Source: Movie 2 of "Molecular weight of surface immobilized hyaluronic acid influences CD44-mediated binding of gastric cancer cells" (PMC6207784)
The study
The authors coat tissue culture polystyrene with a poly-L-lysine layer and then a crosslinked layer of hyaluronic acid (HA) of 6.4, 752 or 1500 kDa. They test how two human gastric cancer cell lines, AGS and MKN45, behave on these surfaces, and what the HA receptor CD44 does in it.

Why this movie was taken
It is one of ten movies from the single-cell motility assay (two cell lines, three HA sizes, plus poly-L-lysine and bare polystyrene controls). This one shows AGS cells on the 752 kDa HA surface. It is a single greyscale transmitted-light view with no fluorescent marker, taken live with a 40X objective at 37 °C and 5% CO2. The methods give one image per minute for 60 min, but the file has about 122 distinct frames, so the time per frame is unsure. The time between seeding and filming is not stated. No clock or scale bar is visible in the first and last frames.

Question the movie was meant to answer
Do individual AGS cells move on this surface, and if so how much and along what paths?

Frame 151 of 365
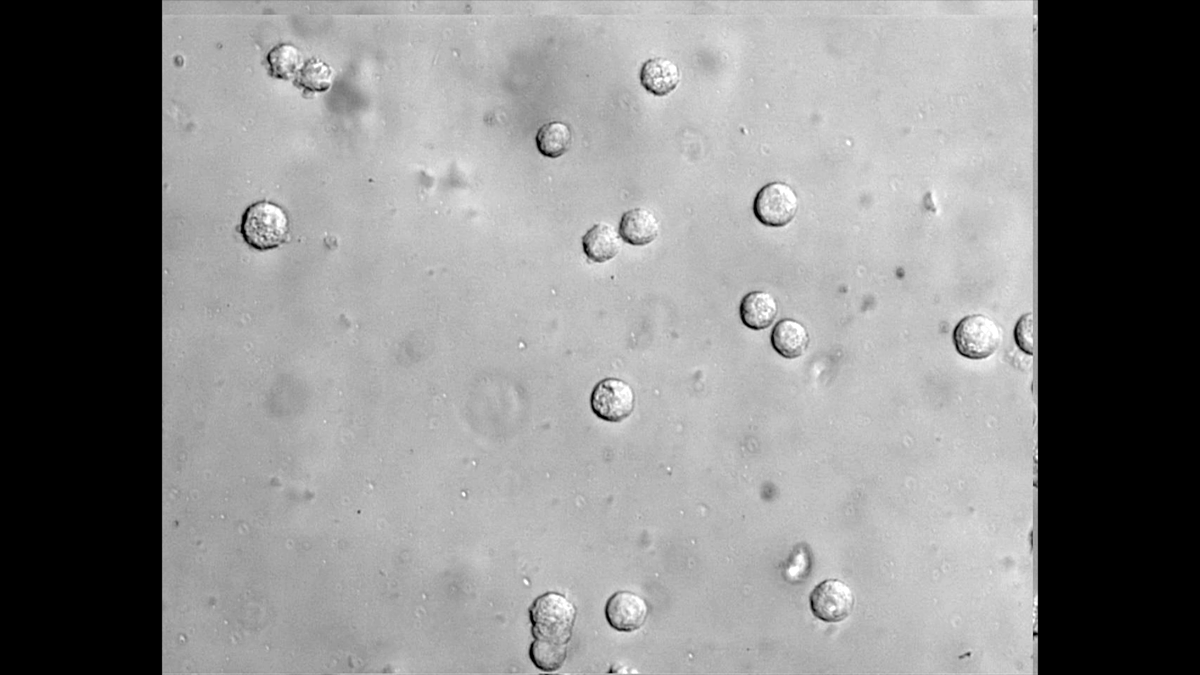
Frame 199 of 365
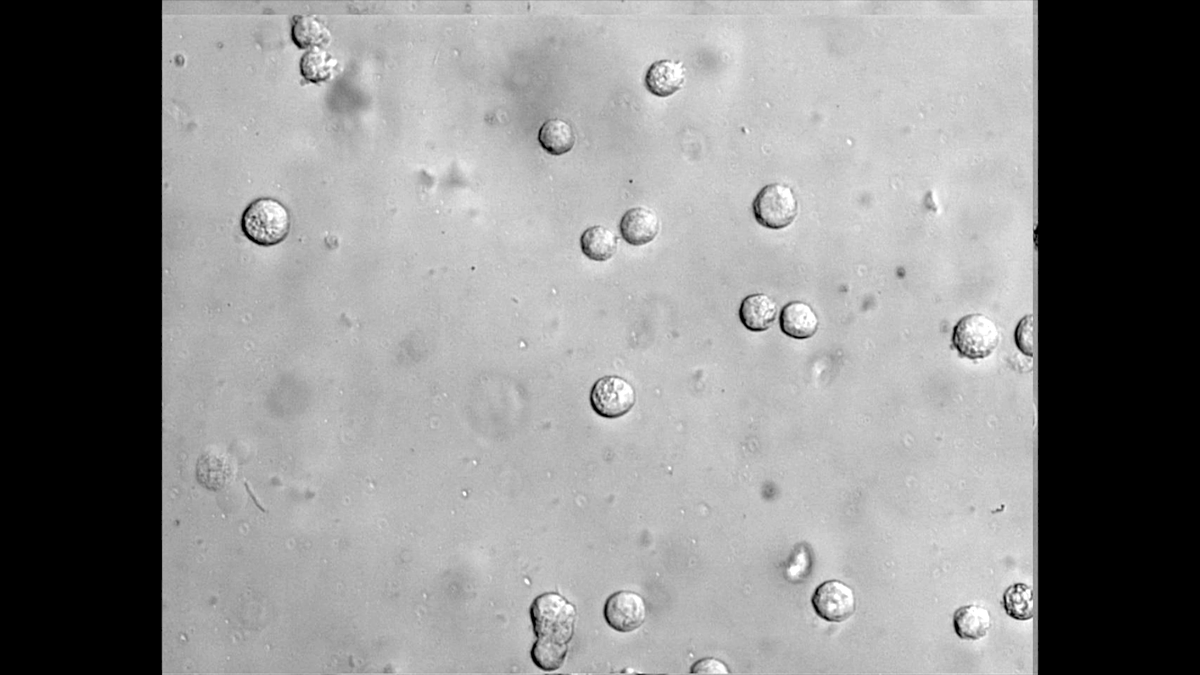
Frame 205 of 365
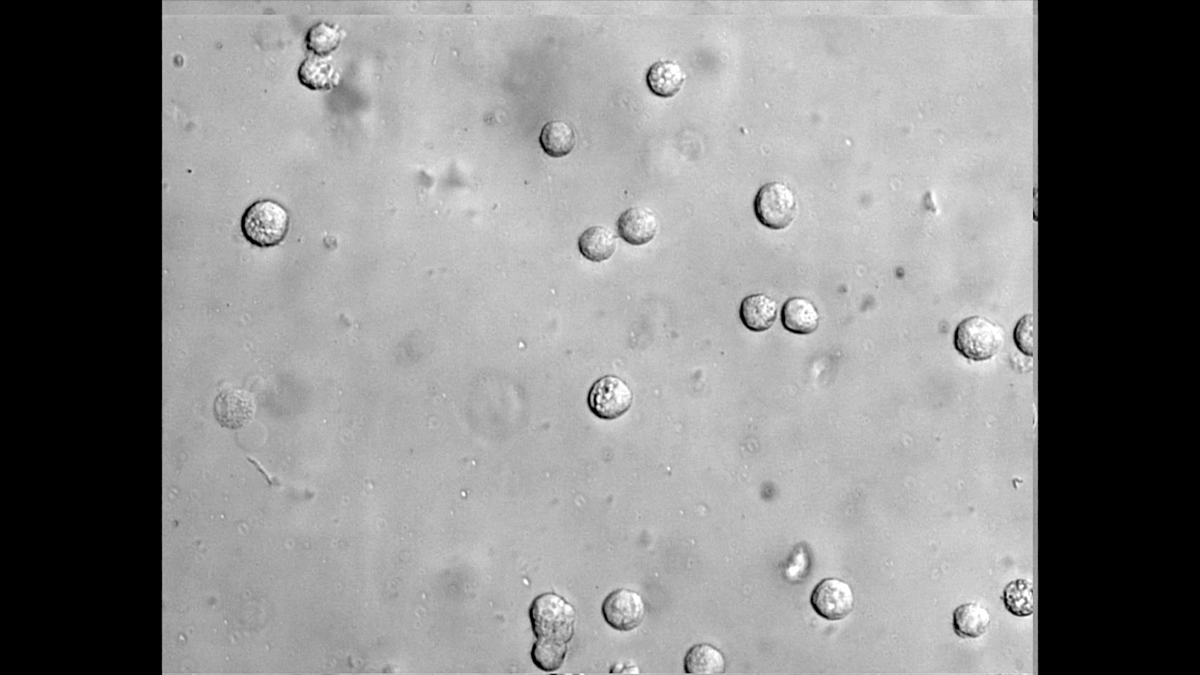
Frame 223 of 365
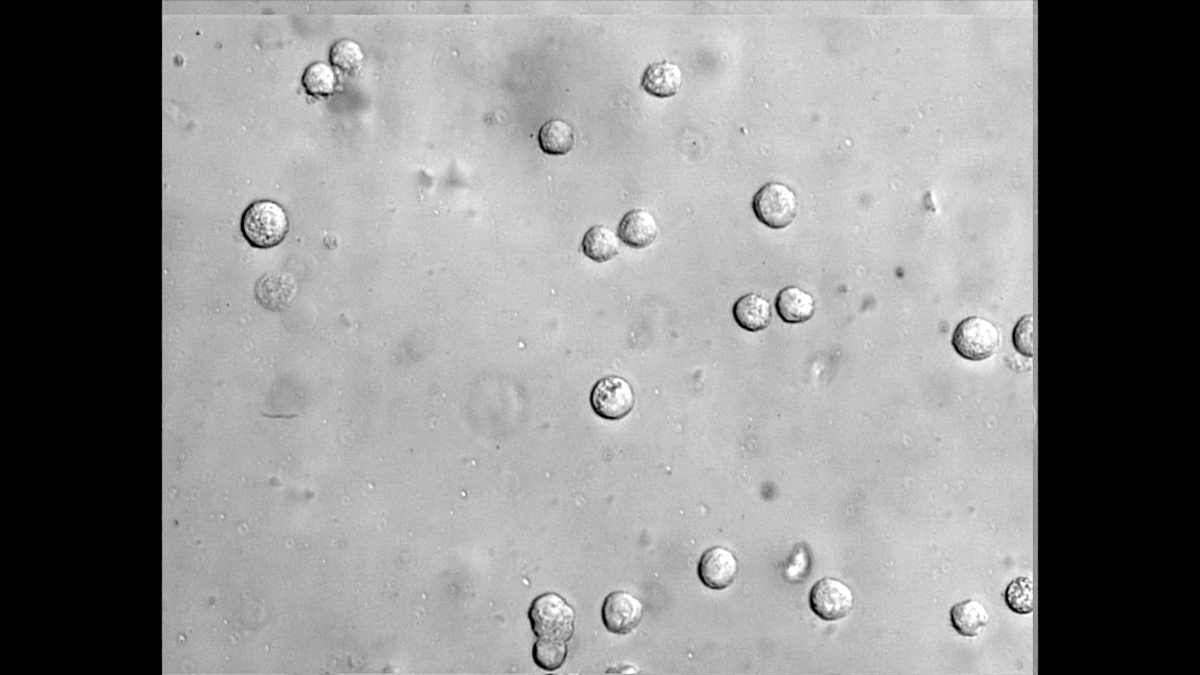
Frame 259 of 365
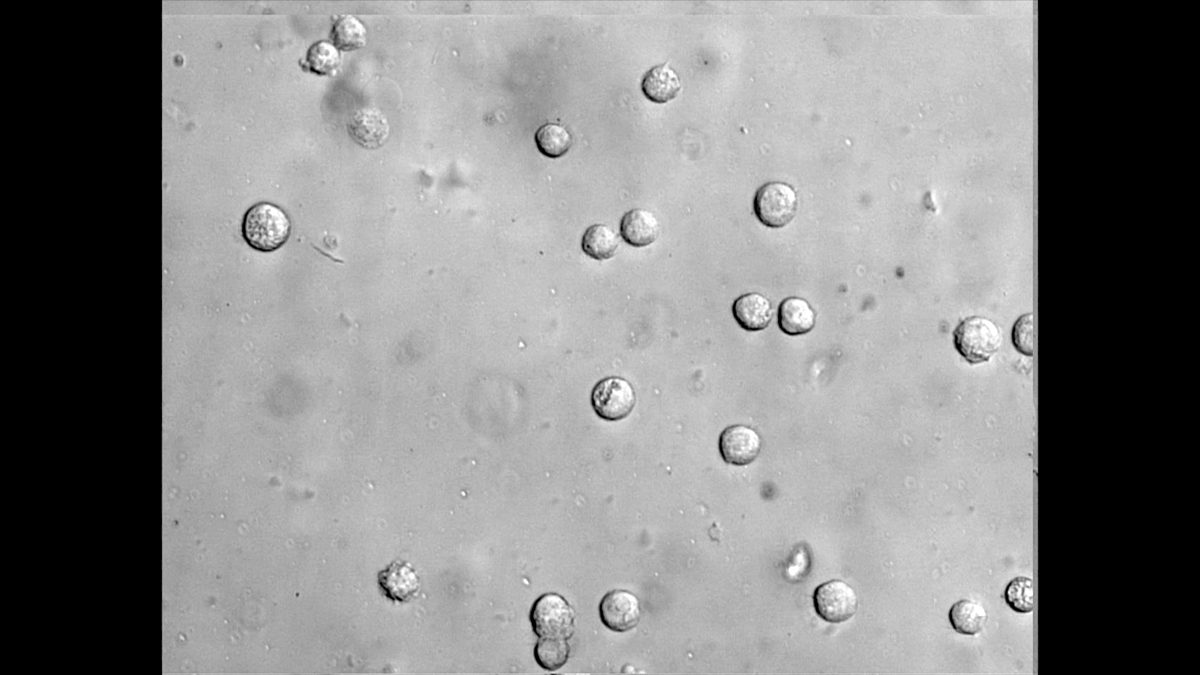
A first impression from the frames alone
The anchor cell of the trio creeps slowly against the prevailing drift. Frames: relative to fixed marks in the close-up, which hardly move, this cell shifts by roughly half a cell diameter toward the lower edge and slightly sideways between about frames 124 and 351, then steps partly back by frame 361. Unattached cells and ghosts go toward the upper edge in the same period. Inference: passive carriage by that flow does not predict upstream movement, so this is the movie's best candidate for weak traction or pulling by neighbours. It could also be a rigid cluster pivoting about an off-centre tether, or recoil as the third cell swings round. The notes mention only a small early opposite slip.

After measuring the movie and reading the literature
One held cancer cell shifts against the drift
A gastric cancer cell caught on a hyaluronic-acid surface shifted by about half its own width against the drift that carries loose cells past it, as did one lone cell out of the 16 nearly still objects followed in the same film; whether it was pulling itself, being pulled or just wandering was not tested.

What was not tested comes first. No force, contact, inhibitor or known flow is available here, so the cause of the motion is open. The shift itself is real.

Loose AGS cells drift to the upper edge of this field: 34 of 34 overlapping fast windows, median 22 px/min. One cell stops alone in the middle and becomes the centre of a cluster. After registration to fixed marks, it ends 16 px (segmentation, images 19-59) or 19 px (ring fit, images 18-60) nearer the lower edge, about half its diameter. Five still cells moved by -3 to +7 px under the ring fit.

The motion is uneven. About 8 px comes soon after arrest, mostly before the second cell touches. Around images 37-41 the cell goes back up with its right-hand partner, then down again, with a small step back at the end.

How common is it? Of 16 near-stationary objects, 2 moved at least 15 px and both went upstream: the anchor and a lone cell near the top. At 10 px the count is 3, the third being the anchor's own partner; none went as far downstream. So a neighbour is not always required, though partner and anchor do move together (r = 0.53 in y). Two independent cases going upstream would happen 1 time in 4 by chance.

Is it directed? Random-sign versions of the anchor's steps match its net shift with p 0.08-0.15, on only 10 or 7 steps, so neither directed nor random motion is proved. Its centre stays within 13 px of one point, less than its radius, which a single contact would allow. Against that reading, its mean squared displacement does not level off by 16 min.

A rigid trio is ruled out for images 47-59, as the third cell swings about 130 degrees while the right one hardly turns. Rigid pivoting of the earlier pair, and flow beneath the cell, were not tested.

No equivalent was found in 0 of 3 testable movies, with imperfect registration; two more had too few still cells.

I favour a loosely held, wandering cell at about 50%, with weak traction at about 25%. The nearest paper opened, on leukocyte-type cells moving upstream on ICAM-1, describes a different cell, ligand and controlled flow. In the passages and figures opened, Fig 6 and Fig S5 included, the source paper gives displacements and tracks but not this event.

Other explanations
1. Weak active traction or crawling, about 25%. For: net motion opposes the drift; a lone cell does it too; 3 of 3 shifts of 10 px or more are upstream. Against: no spreading or lamellipodium seen at this resolution, the anchor's path reverses, directedness is not significant. Traction was not measured.
2. Pulling or loading by neighbours as the main cause, about 12%. For: 3-image steps of anchor and right-hand cell correlate (r = 0.42 in x, 0.53 in y, n = 33 overlapping steps). Against: about 8 px comes mostly before contact; the third cell gives r = 0.30 in x but -0.27 in y (n = 11); the top cell has no touching neighbour. The lone cell shows only that neighbours are not always needed.
3. Rigid pivoting. For the trio over images 47-59 it is refuted: seen from the anchor, the third cell swings about 130 degrees while the right cell stays at 2-17 degrees (ring fit; segmented centroids in a check agree). Ring-fit distances to the third cell (31 px) are too short, so that fit is biased in x. Rigid pivoting of the earlier pair about an off-centre tether was not tested: about 5%.
4. Local or near-wall counterflow, about 5%. Against: passing cells and one debris clump go up. Flow under the cell, and around images 37-41, was not measured.
5. Drift, focus or segmentation artefact, under 3%: registered marks, two localisations and still cells speak against it.

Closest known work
Nearest opened: PMC13741953 (passages): KG-1a cells migrate upstream on ICAM-1 under set shear, through LFA-1 and F-actin-rich lamellipodia. Same: motion against flow. Differs: leukocyte line, integrin ligand, controlled flow, a reproducible behaviour. Left as new: only a half-cell upstream shift of 2 round gastric cancer cells (plus one joined neighbour) on hyaluronic acid, cause unknown.
PMC6207784 (source, passages): mean displacements and example tracks only.
PMC7312511 (opened, only the abstract passage came back): hyaluronan coat in early stem-cell adhesion; no upstream shift in it.
Not opened, search openings only: PMC10651737 and PMC6527389 (leukocyte and T-cell upstream migration on ICAM-1), PMC8230032 (leukocyte tethers), PMC13299323 and PMC4330908 (CD44-hyaluronan in rolling or leukocyte trafficking). No opened paper describes wandering of held cells on hyaluronic acid.

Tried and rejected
Came out against the favoured reading: no plateau in the anchor's or top cell's mean squared displacement; all shifts of 10 px or more upstream. Depends on window: the right-hand cell is net -6 px in y from image 25 but +8 px from image 30. Common cause: anchor against top cell r = 0.33 in x, -0.21 in y; against a still cell 0.01 and -0.18. The anchor was picked because it moved upstream, so its p values flatter it. A first batch script returned nothing and was rerun in parts. No calls remained for pivoting of the pair, flow next to the anchor around images 37-41, or a better registration of the other movies. No speed in micrometres is given, as no pixel size is stated.

